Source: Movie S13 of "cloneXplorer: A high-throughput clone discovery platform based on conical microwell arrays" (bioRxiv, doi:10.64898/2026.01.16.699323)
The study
The authors load single human T cells and antigen-presenting cells (APCs) into conical microwells (bottom diameter 65 µm), image them for days, and pick and expand T cell clones selected for reactivity to the melanoma peptide MART1. The expanded lines are then re-challenged with APCs.

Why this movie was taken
It is the no-peptide control of a cytotoxicity assay. One microwell holds a single T cell of expanded line F12, loaded first (0 h), and GFP-expressing K562 APCs carrying HLA-A*02:01, added by about 1 h (the matching figure gives three). The APCs were treated with DMSO, the peptide solvent, instead of MART1. Three panels, left to right: brightfield (BF); GFP, marking APCs, whose loss of signal is scored as death; and TXR, a red channel that is probably the fluorescent antibody detecting secreted IFN-γ on the microwell wall (the paper does not define the label). 28 frames, printed clock 0.0 to 140.4 h; no scale bar.

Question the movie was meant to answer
What happens over time to the T cell and the GFP-labelled APCs, and to the red-channel signal, when no MART1 peptide is supplied?

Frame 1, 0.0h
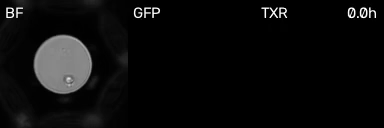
A single T cell of line F12 rests alone on the microwell floor, with no target present to engage its receptor. Brightfield shows one rounded, refractile cell toward the wall, roughly 10 µm across if the bright disc is the 65 µm well bottom, a plausible size for an expanded T cell. The GFP and TXR panels lack even camera background, so they were probably not recorded here and say nothing about reporter or captured IFN-γ; the APCs have not yet been added in any case.

The line was selected for a T cell receptor that recognises MART1 peptide held in HLA-A*02:01. In cytotoxic T cells generally, binding enough of these complexes builds an immune synapse, through which perforin and granzymes enter the target and kill it, while IFN-γ is secreted. K562 cells are leukaemia cells without surface classical HLA class I (PMC6352444), so the introduced HLA-A*02:01 should be their main route for showing peptide to this receptor.

Here that HLA will carry only the APCs' own peptides. The experiment therefore asks whether the T cell ignores living, dividing targets without MART1, or kills them through background recognition or peptide-independent, NK-like receptors, to which K562 cells are known to be sensitive.

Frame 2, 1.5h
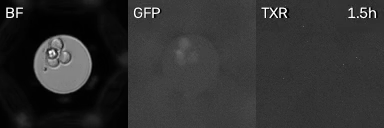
The T cell now has company: APCs have been added, and the cells form one tight cluster against the wall. Brightfield shows three larger, smooth cells, roughly 15 µm across, packed around a smaller, highly refractile one. That small cell resembles the T cell of 0 h and lies about 35 µm from its starting place, through crawling or displacement during loading, but it also carries the brightest GFP in the well.

Either the rounded T cell sits on an APC and concentrates its light, or the small cell is a fourth, compact APC and the T cell is hidden in the cluster. Identities are therefore provisional, and the APCs number three or four. Their GFP is faint but clear, so they arrived with their reporter retained.

Touching allows the T cell to scan HLA-A*02:01, but contact alone does not show a synapse. TXR has only diffuse background, with no ring where IFN-γ would be captured on the well wall, so no release is detectable yet.

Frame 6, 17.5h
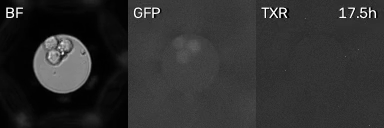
The APCs survive their first 16 hours beside the T cell, with no sign of peptide-triggered killing. Their visible number wavers as the cluster stacks and spreads: four GFP patches at 9.5h, two at 13.5h and three cell-sized ones at 17.5h. The well's total GFP stays level within about 15% throughout, so the dip to two was overlap, not death. The fourth patch at 9.5h was a compact, round body about 11 µm across, also visible at 5.5h; by 17.5h it is no longer separate. It may be stacked with another APC, be the rounded T cell overlying one, or be a small APC that died, since bright granules now lie at the contact.

The T cell is probably the thin, curved body without clear GFP at the cluster's edge at 13.5h and the narrow, dark one between APCs at 17.5h, although I cannot follow it securely.

The level GFP also means the APCs have not yet begun net growth. TXR shows no ring on the wall, whereas in the authors' MART1 well F12 has produced a clear ring by about 9.5h. If the ring is captured IFN-γ, contact here triggers no comparable release.

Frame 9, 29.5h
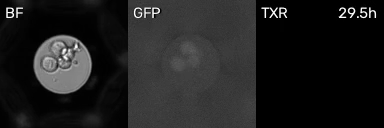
The T cell appears alive and motile, repeatedly contacting the APCs without visibly killing them. A narrow, irregular body without detectable GFP lies beside the cluster at 21.5h. A flattened one then appears on the cluster's opposite side at 25.5h, and at 29.5h a branched, refractile one reaches among the APCs from near the wall. If these are the same cell, it shifts roughly 30 to 40 µm between frames, fitting a polarised, crawling T cell, although its path is unseen.

Three large APCs with nearly equal GFP stand out at 21.5h and 25.5h. At 29.5h they overlap into one lone cell and a merged group holding about twice its GFP, so no APC's worth of reporter is missing; the group could be two large APCs or one with two small daughters. Repeated contact without loss of GFP fits brief scanning that never triggers lethal killing, though synapses cannot be seen here. The lone APC is large and round with a central bar, possibly a mitotic chromosome plate, but division is not yet shown.

TXR still shows no wall ring at 25.5h, when the authors' MART1 well has a strong one. At 29.5h the channel is blank there too, so recording probably stopped and later frames cannot report on IFN-γ.

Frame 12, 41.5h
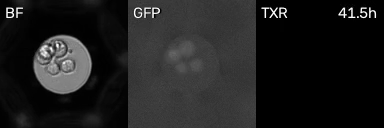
The APCs are now multiplying beside the T cell: three large cells have probably become four, and none is visibly lost. At 33.5h two larger APCs, about 18 µm across, accompany two smaller ones of about 14 µm. Each small cell carries a little over half the GFP of a large one, as expected if one APC had shared its cytoplasm between two daughters. Four GFP patches persist at 37.5h and 41.5h, so the increase is not a passing overlap effect. The well's total GFP, flat over the first day, rises by about half between 25.5h and 41.5h, so the colony is making new cell mass and not merely rearranging. The barred cell of 29.5h was probably not the parent, since a large, undivided cell remains near its position at 33.5h.

The T cell, probably the slender GFP-negative body about 15 µm long at 33.5h, still contacts APCs and then becomes hard to separate from the cluster. Growth despite this contact fits ineffective recognition without MART1. TXR remains blank, so IFN-γ release cannot be judged.

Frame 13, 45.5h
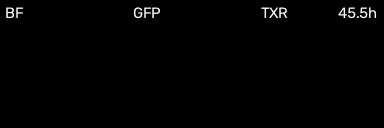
The state of the T cell and APCs at 45.5h is unknown, because no image was recorded: even the brightfield outline of the well is missing. The missing GFP therefore cannot be scored as APC death, since killing would remove the reporter but leave cell bodies or debris in a visible well. The empty TXR panel likewise says nothing about IFN-γ.

The last evidence is from 41.5h, when four GFP-positive APCs remained, two larger ones by the wall and two smaller ones beside them. The T cell was probably hidden in the crowded, refractile pair at the wall, where bodies overlap. The APCs have probably gone on growing, but four unseen hours are long enough for a division or for a cytotoxic T cell to kill a target, so neither can be excluded. The next usable frame must be compared with 41.5h: four or more GFP-positive cells would support continued survival, whereas a lost GFP patch with shrunken remains would suggest death.

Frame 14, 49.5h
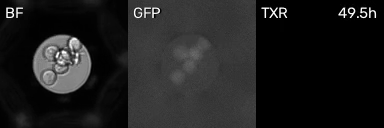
The APCs came through the unseen gap alive and have probably increased again, from four to about five. Five GFP patches now match bodies in brightfield: one cell at the wall, three in or around the central cluster, and one rounded, smooth cell about 16 µm across standing apart. This meets the test I set at 45.5h and supports continued survival. One more division since 41.5h would explain the count and fits K562 cells doubling in about a day, but the division itself was not seen and a cell hidden by overlap could also have emerged.

The T cell is probably the irregular, spiky body about 15 µm long on the cluster's edge, where no distinct GFP patch lies. Its fine projections fit a living cell probing its neighbours, although debris could look similar, and the strongly refractile cluster centre could hide either. If it is the T cell, it remains in contact with APCs without depleting them. TXR is still blank, so IFN-γ cannot be judged.

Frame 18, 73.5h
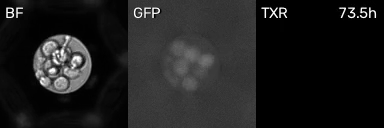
The APCs keep multiplying despite three days with the T cell, and their growing colony now fills much of the well floor. About six GFP-positive cells are visible at 55.5h. They then stack tightly at 61.5 and 67.5h and spread out by 73.5h into roughly eight or nine bodies, five of them clearly GFP-positive. Near-doubling from about five in a day fits K562 growth, although overlap makes the count approximate. The dimmer bodies along the wall and beside the right-hand APC could be out-of-focus or low-GFP APCs, so they do not establish killing.

The T cell is probably the slender, process-bearing body without distinct GFP that appears at different edges of the colony, reaching about 20 µm from cluster to wall at 73.5h. Its changing position and shape favour a living, crawling cell over the debris considered at 49.5h, though its path is unseen. It probably keeps probing without receiving enough signal to kill on a scale that outpaces APC growth. TXR remains blank and uninformative.

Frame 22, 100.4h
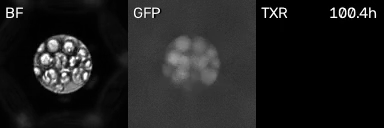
The APCs have kept expanding and now cover nearly the whole well floor, so four days with the T cell have not stopped the colony growing. About nine or ten GFP patches are separable at 82.4h. By 100.4h there are roughly 13 to 15 bodies, most overlying GFP, up from eight or nine at 73.5h. The colony alternately clumps and spreads. At 94.4h one compact cell and its neighbours in a dense clump look much brighter, then no longer stand out, so stacking or mitotic rounding is likelier than a lasting rise in GFP.

Visible bodies undercount stacked cells. The well's total GFP, which includes light from hidden layers, has doubled about every 24 hours since 29.5h. APCs lying alone have brightened roughly 1.5-fold, so cell number probably doubled every 25 to 30 hours, near normal for K562; a single K562 cell filmed in the authors' microwells doubles about every 20. After a slow first day, the colony thus shows little sign of restraint. Occasional undetected killing cannot be excluded, but no individual APC death is visible.

The T cell is probably the branched, process-bearing body at the colony's edge at 88.4h. By 100.4h it cannot be identified, so its survival is uncertain. TXR remains blank.

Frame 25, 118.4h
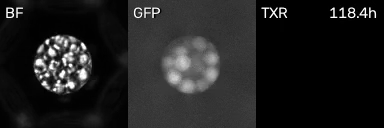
The APC colony has filled the well floor and is now probably growing upward into layers. The gap still open beside the wall at 100.4h is occupied by 118.4h, and brightfield breaks up into many small refractile highlights, as expected when light passes through stacked cells. These highlights no longer equal cells, so I cannot give a reliable count. The well's total GFP nevertheless rises about 1.6-fold in these 18 hours although the floor was already almost covered, which supports cells being added in depth.

Most of the colony still holds GFP: about nine patches stand out at 106.4h, they merge into an almost continuous sheet at 112.4h, and eight to ten ring a dimmer centre at 118.4h. That centre still contains bodies and carried GFP six hours earlier. Cells shifting out of focus or GFP-positive cells moving outward could explain the dimming, and total GFP did not fall; local APC death is possible, but no individual cell can be followed losing its signal.

The T cell cannot be picked out, so its survival and contacts are unknown. The colony's persistence still argues against widespread killing without MART1. TXR remains blank and uninformative.

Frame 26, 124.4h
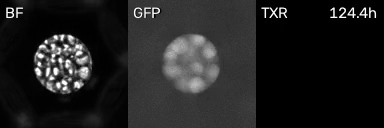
The APCs are still alive as a packed, GFP-positive population, and they keep changing places within the crowded well. About nine or ten GFP patches remain separable, similar to 118.4h. A patch now lies within the formerly dim centre, and GFP fills the dim stretch beside the wall, so cells moving or shifting in depth now explain that dimming better than local death.

The two brightest APCs of the last frame have no equally bright counterparts. They may have moved out of focus, flattened or divided their GFP between daughters; death of one or both cannot be excluded, since neither can be tracked across six hours. Brightfield highlights in the centre are small and elongated, probably from cells squeezed and stacked, while larger, smooth bodies persist along one wall.

The well's total GFP has risen only about 5% in six hours, far less than daily doubling would give, so growth is probably slowing now that space or nutrients are limiting, although light lost within a deepening stack could hide some of it. The T cell remains unidentifiable, and TXR is blank and uninformative.

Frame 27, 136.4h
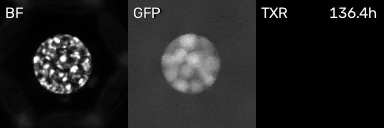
The APCs remain alive at 136.4h and have probably packed more deeply, with no sign that the T cell is reducing them. GFP now spreads almost continuously across the well, including the centre that was dim at 118.4h, and roughly ten to twelve overlapping patches can be separated. Patches do not equal cells, but the well's total GFP has also risen by about a fifth in 12 hours, which fits continued, slower growth into layers or more GFP per cell.

The larger, smooth bodies along one wall have mostly given way to smaller highlights, probably as cells are squeezed and stacked. Such highlights could resemble apoptotic fragments, but widespread death should leave GFP-dark areas. The brightest central spot, about 8 µm across, overlies strong GFP, so it is more likely light focused by living APCs than a corpse or the T cell. A dimmer sector near the wall still has GFP above background; cells have probably shifted there, though an isolated death could be hidden.

The T cell's fate remains unknown, and TXR is blank and uninformative.

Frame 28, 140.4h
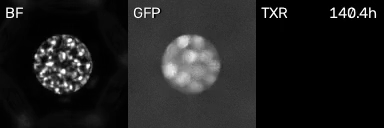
The APCs end the movie alive and crowded, still rearranging after nearly six days without MART1. About nine or ten GFP patches stand out, with especially bright ones beside two stretches of wall and near the centre. The sector between them is dimmer but still above background, so cells have more likely moved or shifted in depth than died there, though an isolated death could be hidden. Few brightfield highlights keep their shape over four hours; the round central spot of 136.4h has no round counterpart in place, which fits light focused by shifting living cells.

Overall, three or four founders overgrew the well, and its total GFP is now about 20 times the first-day level, so the T cell did not control them. The authors' companion movie shows the opposite with MART1: one F12 T cell fragments APCs from about 13.5h, and no GFP-positive APC remains by 73.5h. The contrast supports a receptor lacking its peptide here, but it compares one well with one well, and this T cell was last tentatively seen at 88.4h, so later loss or inactivity remains possible. TXR, blank since 29.5h, cannot exclude later IFN-γ release.

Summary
F12's T cell receptor was selected to recognise MART1 in HLA-A*02:01. Matching contacts should trigger target killing and IFN-γ secretion; without MART1, HLA displays only the APCs' own peptides. The T cell sat alone at 0 h and had three or four APCs beside it by 1.5 h. A process-bearing body without distinct GFP, probably the T cell, appeared at changing places among the APCs from 21.5 h, including 29.5 h, consistent with crawling and repeated probing. Synapses and its continuous path were not seen.

The APCs' total GFP stayed level for the first day, then doubled about daily until roughly 112 h and more slowly afterwards. No division was caught, but bodies increased: four at 33.5 h, about five at 49.5 h, eight or nine at 73.5 h and at least 13 to 15 at 100.4 h. By 118.4 h they filled the well floor and were probably layering. They remained crowded, GFP-positive and rearranging at 140.4 h. The T cell was last tentatively identified at 88.4 h, so its later survival is unknown.

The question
For the APCs the answer is clear at population level: they survived and overgrew the well without MART1, as 29.5, 49.5, 73.5, 100.4 and 140.4 h show. Overlap could hide isolated deaths, and one small GFP-positive body seen at 5.5 and 9.5 h is not separable by 17.5 h. The 45.5 h frame was blank in every panel and says nothing about death. The T cell's story is tentative to 88.4 h and unknown afterwards. TXR showed no ring on the well wall from 1.5 to 25.5 h, although the authors' MART1 well of the same line formed one by about 9.5 h; if the ring is captured IFN-γ, this well released none comparable. From 29.5 h TXR is blank in both movies, so later release cannot be judged. In the MART1 well a single F12 T cell fragmented its APCs from about 13.5 h and no GFP-positive APC remained by 73.5 h. Killing thus appears to depend on peptide, although this is one well against one.

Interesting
First, the APCs paused for about a day before growing at a near-normal pace. Total GFP was flat to 25.5 h, then doubled about every 24 hours; allowing for brighter cells, numbers probably doubled every 25 to 30 hours. A single K562 cell in the authors' microwells doubled about every 20 hours without such a pause. Recovery from handling, DMSO or peptide-pulsing conditions, early T cell restraint or an unseen early loss could explain the lag. Confidence in the lag is moderate, in its cause low. APC-only wells with a nuclear marker would separate these.

Second, GFP patches are much brighter at 118.4 and 140.4 h than at 29.5 or 49.5 h, although surrounding background slightly falls. APCs lying alone brightened roughly 1.5-fold by 73 to 94 h, so cells probably gained GFP, but stacking must add much of the rest. I am fairly confident of the brightening, provided acquisition and display were constant. Confocal stacks and per-cell flow cytometry would test its cause.

Third, the probable T cell stayed motile for days without controlling its targets. It may scan without receiving a stop signal, or this individual cell may be inactive, which the MART1 well cannot exclude because it holds a different cell. Confidence is moderate early and low later. Label the T cell, image every minute with a calcium reporter, then add MART1 late to test whether it can still kill.

